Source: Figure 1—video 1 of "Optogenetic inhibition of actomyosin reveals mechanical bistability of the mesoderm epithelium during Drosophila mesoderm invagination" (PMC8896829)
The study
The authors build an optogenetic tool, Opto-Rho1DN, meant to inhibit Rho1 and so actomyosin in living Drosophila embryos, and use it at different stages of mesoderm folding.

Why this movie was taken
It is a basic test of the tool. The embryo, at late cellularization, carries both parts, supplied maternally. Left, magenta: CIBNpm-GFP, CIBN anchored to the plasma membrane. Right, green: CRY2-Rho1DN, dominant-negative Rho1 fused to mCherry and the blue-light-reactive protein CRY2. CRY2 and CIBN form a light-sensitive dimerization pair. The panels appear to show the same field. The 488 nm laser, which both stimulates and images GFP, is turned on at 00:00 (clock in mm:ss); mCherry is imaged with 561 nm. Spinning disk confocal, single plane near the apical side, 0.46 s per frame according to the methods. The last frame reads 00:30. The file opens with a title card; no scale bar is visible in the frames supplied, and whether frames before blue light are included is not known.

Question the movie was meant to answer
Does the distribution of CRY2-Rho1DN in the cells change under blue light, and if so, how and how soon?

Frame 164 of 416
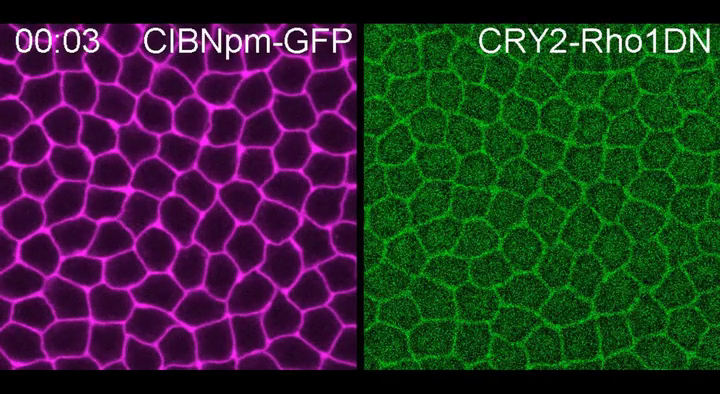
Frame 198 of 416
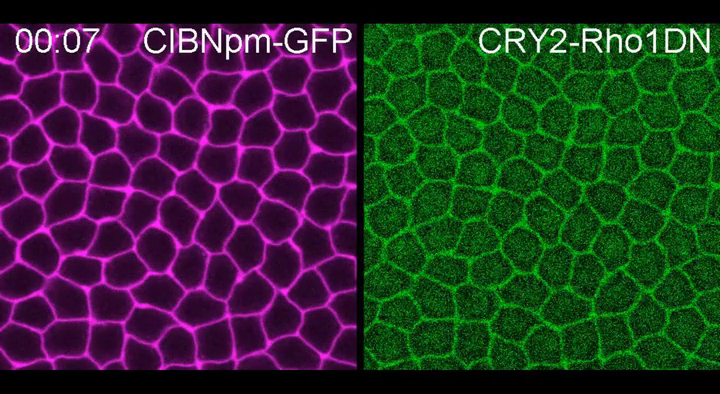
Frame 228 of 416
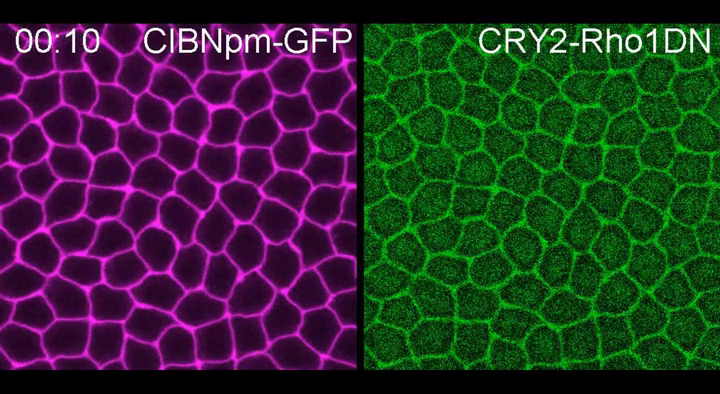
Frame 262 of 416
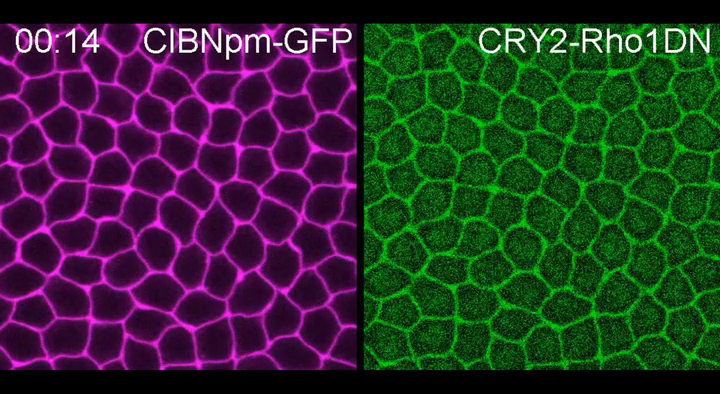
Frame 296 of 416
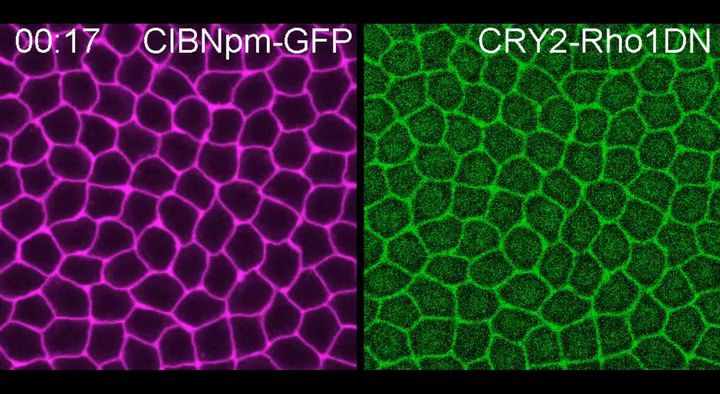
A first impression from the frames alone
A rounded CRY2-Rho1DN pool stays uncaptured inside a depleted cytoplasmic rim. Seen: the mCherry signal is nearly even before light. After light the cytoplasm beside the membrane darkens, but a rounded interior area keeps its signal to 00:30. Established: a soluble protein should mix across a cell this narrow in about a second, so a lasting step implies a barrier or retention. Inference: blue light has separated two pools that looked the same, probably nuclear protein without access to CIBN and cytoplasmic protein that has it. The tool would then have a light-resistant reserve that could leak out and keep dosing the membrane, or could hold nuclear RhoGEFs such as Pebble. The background says nothing about this reserve.

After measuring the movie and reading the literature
Nuclei probably hold back part of a light tool
In one fly embryo, blue light drew a Rho1-blocking protein to the cell membrane but left a rounded share inside all 56 measured cells for 30 seconds, and a second embryo with visible nuclei indicates that this share lies in the nucleus.

What could not be tested comes first. The main movie carries no nuclear marker, and no movie shows photobleaching or an export-signal control. Nuclear identity there is carried over from one other embryo, and the reason for retention is unknown.

What is seen is clear. Opto-Rho1DN is a soluble inhibitor that blue light gathers at the plasma membrane. Before light, mCherry is flat from membrane to cell centre. Afterwards the centre is brighter than the zone beside the membrane in 56 of 56 cells, by 17 grey levels at 27-30 s, against -1 before. The rim empties with a half-time near 3.6 s; the centre loses about 9% by 30 s. GFP falls towards the centre, so this is not bleed-through. All values jump when the laser starts, so only spatial contrast should be compared across that point, and the pool's edge is blurred.

What is the pool? In the paper's second movie, Sqh-GFP leaves nuclei as dark voids. As published, pool and nuclei do not match, a result against the claim. But mCherry membranes then run through nuclei, which points to a channel offset. A shift of about 8 px, chosen only to remove that overlap, brings the pools into the voids by eye. Without any colour-leak correction, nuclei then exceed cytoplasm at equal distance from the membrane by 0.6 grey levels at the start and 9.8 at 168 s, in 78% of 118 local bins; a wrong shift gives none. The per-cell count is weaker: centre above rim in 6 of 12 nuclear-plane cells, where outlines often cut nuclei, against 1 of 14 nucleus-free cells. In one region cytoplasm fell to 71% and nuclei to 80%, with the field at 87%, so nuclei also lose signal.

I judge nuclear protein about 85% likely as the main source. The construct fits: CRY2PHR-mCherry-Rho1 with T19N and C189Y, the latter removing the membrane-targeting signal. Slow passage of a roughly 100 kDa fusion through nuclear pores is inference; binding to nuclear partners such as Pebble is untested.

The passages read never mention this. Figure 1c and 1f show it uncommented, and Figure 1d plots only scaled membrane signal, so an uncaptured share cannot appear there. The nearest other paper, on CRY2-OCRL in the same tissue, excluded nuclei because they were darker than cytoplasm; here they end brighter.

This is a modest property of one tool, seen in one embryo and supported in a second. The paper reports that apical myosin still disappears within a minute, so its conclusions are not undermined. Whether the pool acts as a reserve remains open.

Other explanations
Main-source likelihoods for movie 1, nuclear 85%, the rest shared:
(a) Capture gradient in open cytoplasm: about 5%. For: the rim empties first. Against: stable plateau to 30 s; nuclear match lasting to 168 s in video 2 and no bright core in 13 of 14 nucleus-free cells.
(b) Out-of-focus haze from cytoplasm or yolk-side layers that fills cell centres without a nucleus in the plane: about 5%. For: movie 1 is near-apical, edge blurred; video 2 interiors brighten with depth. Haze from deeper nuclei is a separate, likely contributor and is counted as nuclear.
(c) GFP bleed-through, sharpening or display halo: about 2%. Against: GFP core is below rim in 56/56; 13/14 nucleus-free cells lack a core. The raw data were not available, so sharpening is not fully excluded.
(d) Perinuclear organelle or structure: about 2%. Against: the pool fills the Sqh void by eye.
(e) Smooth cytoplasmic CRY2 oligomers: about 1%. No puncta seen.
Independent of source: (f) retention by nuclear binding, for example to the GEF Pebble, rather than slow transport. Untested and not excluded.

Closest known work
PMC8896829 (opened): the source; visible in Figure 1c and 1f, neither stated nor measured.
PMC4683098 (opened), nearest other paper: CRY2-OCRL with the same CIBN::pmGFP anchor in the same tissue. Its analysis removed nuclei, 'which tended to be darker than true cytoplasmic regions', before taking membrane/cytosol ratios. Same: nucleus treated as a compartment to leave out. Different: here nuclei are about equal to cytoplasm at the start and end up brighter. What is left as new is only that contrast for this one fusion, and the point that its recruitment curve omits the interior share.
PMC6006163 (opened), PMC7717907 (opened), PMC6276876 (opened), PMC5709371 (opened), PMC5309899 (opened): no uncaptured nuclear pool in the passages returned; their figures and supplements were not examined.
PMC8387026 (abstract only, not opened): light-inducible nuclear export in embryos, a different tool.
That nuclear protein cannot reach a plasma-membrane anchor is general knowledge.

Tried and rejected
All results against, in video 2: (1) unregistered and uncorrected, nuclei exceeded the median of a surrounding ring in 47% at the start and only 58-61% later, and pixel correlation of Sqh with mCherry was near zero (+0.14 to -0.05). (2) Unregistered per-cell test: 2-5 nuclear cells per time point, mean core minus rim -0.3 to -12.1, mostly negative, and no useful correlation with nuclear depth. (3) Unregistered matched test at t~123 s: +1.8, 51% positive with no leak correction, +7.2 (78%) and +12.0 (89%) with leak 0.1 and 0.19. Leak correction itself creates nuclear contrast when channels are unshifted, so those positives are not counted; the uncorrected, registered values in a check are the conservative ones. (4) Registered per-cell count 6/12. (5) With full leak correction the nuclear excess is already +5.8 in the first images, so how much of it arose after light is uncertain; video 2 has no dark frames.
The registration was introduced after the first tests failed, because mCherry membranes ran through nuclei. It was fitted on membranes, not on the pool, but remains a post hoc step; one wrong-shift control was run.
Also: apical interiors fall to 57%, but in a fixed window of different depth, so this is not a fair comparison with nuclei. In movie 1 a GFP shadow of the nucleus gave only r=-0.19, in the direction opposite to bleed-through but not decisive. Exchange rate was not fitted.

